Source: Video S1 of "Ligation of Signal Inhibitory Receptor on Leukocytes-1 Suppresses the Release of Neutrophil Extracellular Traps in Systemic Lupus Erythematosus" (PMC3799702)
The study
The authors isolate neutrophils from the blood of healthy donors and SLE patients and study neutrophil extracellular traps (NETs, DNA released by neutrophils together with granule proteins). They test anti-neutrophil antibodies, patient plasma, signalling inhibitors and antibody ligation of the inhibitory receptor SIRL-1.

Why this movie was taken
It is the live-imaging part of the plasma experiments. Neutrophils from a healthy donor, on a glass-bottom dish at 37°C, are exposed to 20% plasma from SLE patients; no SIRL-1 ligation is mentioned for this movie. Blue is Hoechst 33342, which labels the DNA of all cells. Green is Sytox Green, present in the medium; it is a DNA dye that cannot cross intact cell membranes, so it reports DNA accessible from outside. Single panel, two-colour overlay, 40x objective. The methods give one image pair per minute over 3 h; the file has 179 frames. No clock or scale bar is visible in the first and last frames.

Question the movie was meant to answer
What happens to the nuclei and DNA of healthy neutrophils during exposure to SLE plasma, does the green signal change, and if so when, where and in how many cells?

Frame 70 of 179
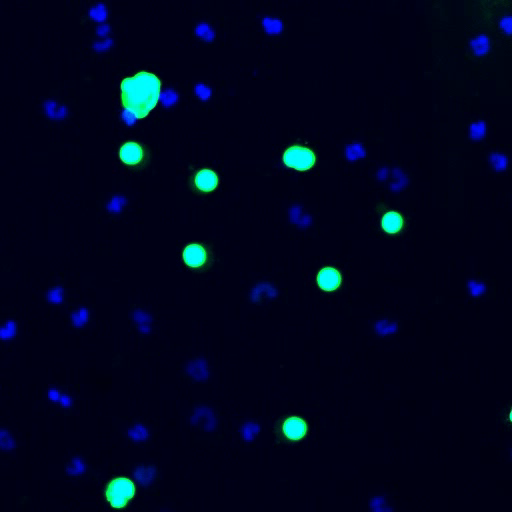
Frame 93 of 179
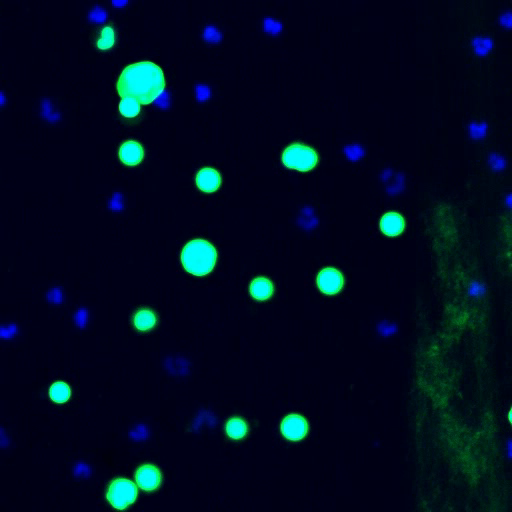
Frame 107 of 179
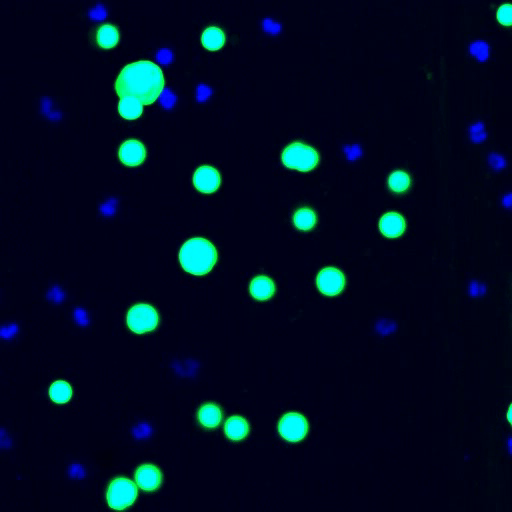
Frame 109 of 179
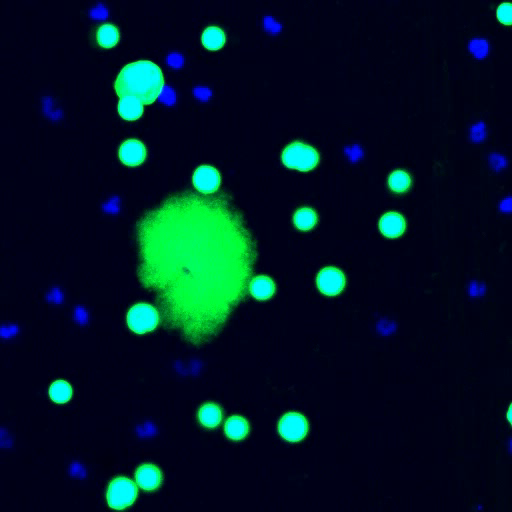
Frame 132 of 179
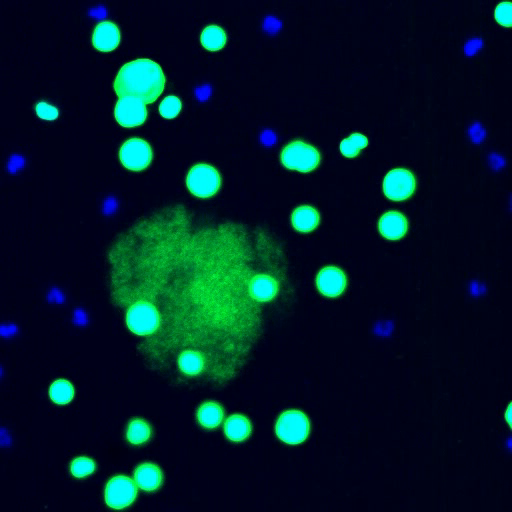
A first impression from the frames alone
Membrane leak comes before nuclear lobe fusion, so the nucleus rounds up in an already permeable cell. Seen: at frames 56, 62, 67 and 72 newly Sytox-positive nuclei still have lobes or a horseshoe. Each is a smooth sphere within a few minutes, without prior expansion, and the order repeats late in the movie. A few compact nuclei round first, so it is not universal. Known: in PMA-driven NET formation chromatin swells long before the plasma membrane ruptures. Inference: a pore or lytic lesion, from complement, gasdermin, antibody or light, may let ions or calcium in and activate enzymes that loosen the lobes. The DNA spheres would then follow leak rather than cause it.

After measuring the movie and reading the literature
Neutrophil membranes leak before their nuclei round up
In one movie of neutrophils in lupus plasma, all 13 dying cells whose nucleus had clear lobes began letting in a DNA dye while still lobed, and in 11 of them the nucleus became a smooth ball 1-10 minutes later; whether the leak causes the rounding was not tested.

What cannot be settled comes first. There is one movie, no live control plasma, no membrane, calcium or lamin marker, and one frame per minute. Order can be measured here; cause cannot.

Classical NETosis is described as losing nuclear lobes, swelling chromatin and rupturing the plasma membrane last. Here the visible order differs. Of 23 nuclei followed from Sytox-negative to Sytox-positive, 13 were clearly lobed well beforehand. None of these 13 was round in the ten frames before dye entry; 11 rounded within twenty frames after it, at a median of four frames, and two did not. Lobes are plain in the blue channel alone, and the order survives a change of green threshold from 8 to 200. The nucleus does not swell first on average (area 0.96, Hoechst 1.00 of baseline). It shrinks in projection to 0.77 as dye floods in, and regains its area only after about twenty frames.

Evidence against a clean leak-first account exists. Lobes begin drawing together in the same one or two frames as the first trace of dye, and in 2 of 13 cells contraction of 10% or more preceded it. The remaining cells are mostly compact and uninformative, since healthy compact nuclei often look round; one was round before or with entry. The late example at frame 158 becomes two-lobed again after looking round.

I infer gradual permeabilisation followed by nuclear coalescence in a leaky cell. This is not a fate separate from NET release: a cell that leaked while lobed at 54-56 burst into a cloud at 108, and another that leaked at 82-84 burst at 150. A shared earlier breakdown of lamina or cytoskeleton could explain both steps. Light is a serious alternative trigger: 405 and 488 nm every minute, Hoechst, RPMI plus Hepes. Spread cells leaked first, 11 of 16 by frame 100 against 3 of 21 compact cells, which fits light, adhesion, or both.

The source paper does not report the sequence. Figure 4A samples every 30 min, passes from lobed blue nuclei to green spheres, and labels green as extracellular DNA.

The nearest opened paper shows ionomycin making neutrophils porous before DNA leaks out, unlike PMA; the same laboratory described toxin-permeabilised Sytox-positive neutrophils. What remains new is the cell-by-cell timing under SLE plasma: a new case of a known kind, and a caution about counting Sytox area as NETs. Seconds-scale imaging with a membrane marker, control plasma, complement blockade and a light-dose series would decide.

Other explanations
1. Light/dye toxicity as trigger (about 30%). For: 405 and 488 nm every minute with Hoechst in phenol-red-free RPMI + Hepes; UVA/blue light alone causes NETosis, and RPMI + HEPES is named as a hazard (PMC6823194); spread cells leak first (11 of 16 by frame 100 vs 3 of 21 compact); later leak farther from the centre (rho 0.43, p=0.04). Against: the centre trend is confounded with spreading; the end-point figure has less Sytox with healthy plasma (Fig 4C), though without this imaging. Untested.
2. A shared earlier event of classical NETosis (lamina or actin breakdown) drives both leak and rounding (about 30%). For: contraction with or before first dye in some cells; at least two leak-first cells became clouds. Against: no average nuclear swelling or Hoechst change before entry.
3. Complement or antibody lysis from 20% plasma (about 25% as trigger). For: known pore-forming class. Against: asynchronous onset over 2 h; heparin plasma; complement never tested.
4. Sytox binding itself reshaping chromatin (about 10%). Not excluded.
5. Detection artefact (<5%). Lobes are visible in the blue channel and the threshold sweep keeps the order.

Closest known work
Nearest: PMC5423591 (Hoppenbrouwers 2017, opened). With ionomycin, membranes become porous and nuclei PI-positive within 15 min, then DNA slowly leaks out, unlike PMA where nuclear swelling is first. Same: permeability first, by live imaging. Differs: ionophore not SLE plasma; no lobed-to-sphere timing in the passages read.
PMC5529471 (van der Linden 2017, same laboratory, opened): S. aureus toxins make neutrophils Sytox-positive without NET release or H3 citrullination. Same: Sytox-positive leaky cells. Differs: those cells did not release NETs, whereas at least two here did; no lobe timing read.
PMC5095114 (opened): review; pores incl. complement/perforin as a distinct route; classical NETosis loses lobes first and ruptures last.
PMC6138659 (opened): swelling from 56 min, rupture at 116 min with PMA; opposite order.
PMC10285529 (opened): model with rounding before permeabilisation; opposite order.
PMC10486724 (opened): segment fusion before membrane disruption; opposite order.
PMC6823194 (opened): light-induced NETs; rival trigger.
PMC6817590 (opened): calcium-PAD4-calpain decondensation; possible mechanism.
PMC7132277 (Thiam 2020): not available.
Left as new: the per-cell timing of lobe fusion after dye entry (11 of 13 cells, median 4 min), with initial compaction, in SLE plasma.

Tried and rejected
Saturation, bleed-through or threshold artefact: rejected. Selection bias from choosing cells lobed just before entry: re-tested with baseline selection, order kept in 13 of 13. Prior swelling: none on average; the same measure detects later enlargement (cell 45, area 256 to 539 px). My first reading that these cells are simply lytic and not NET-forming: rejected, since cells 17 and 89 burst into clouds. Compact nuclei as evidence: dropped, 12% false roundness. Searches on complement and gasdermin/NINJ1 gave no matching sequence.

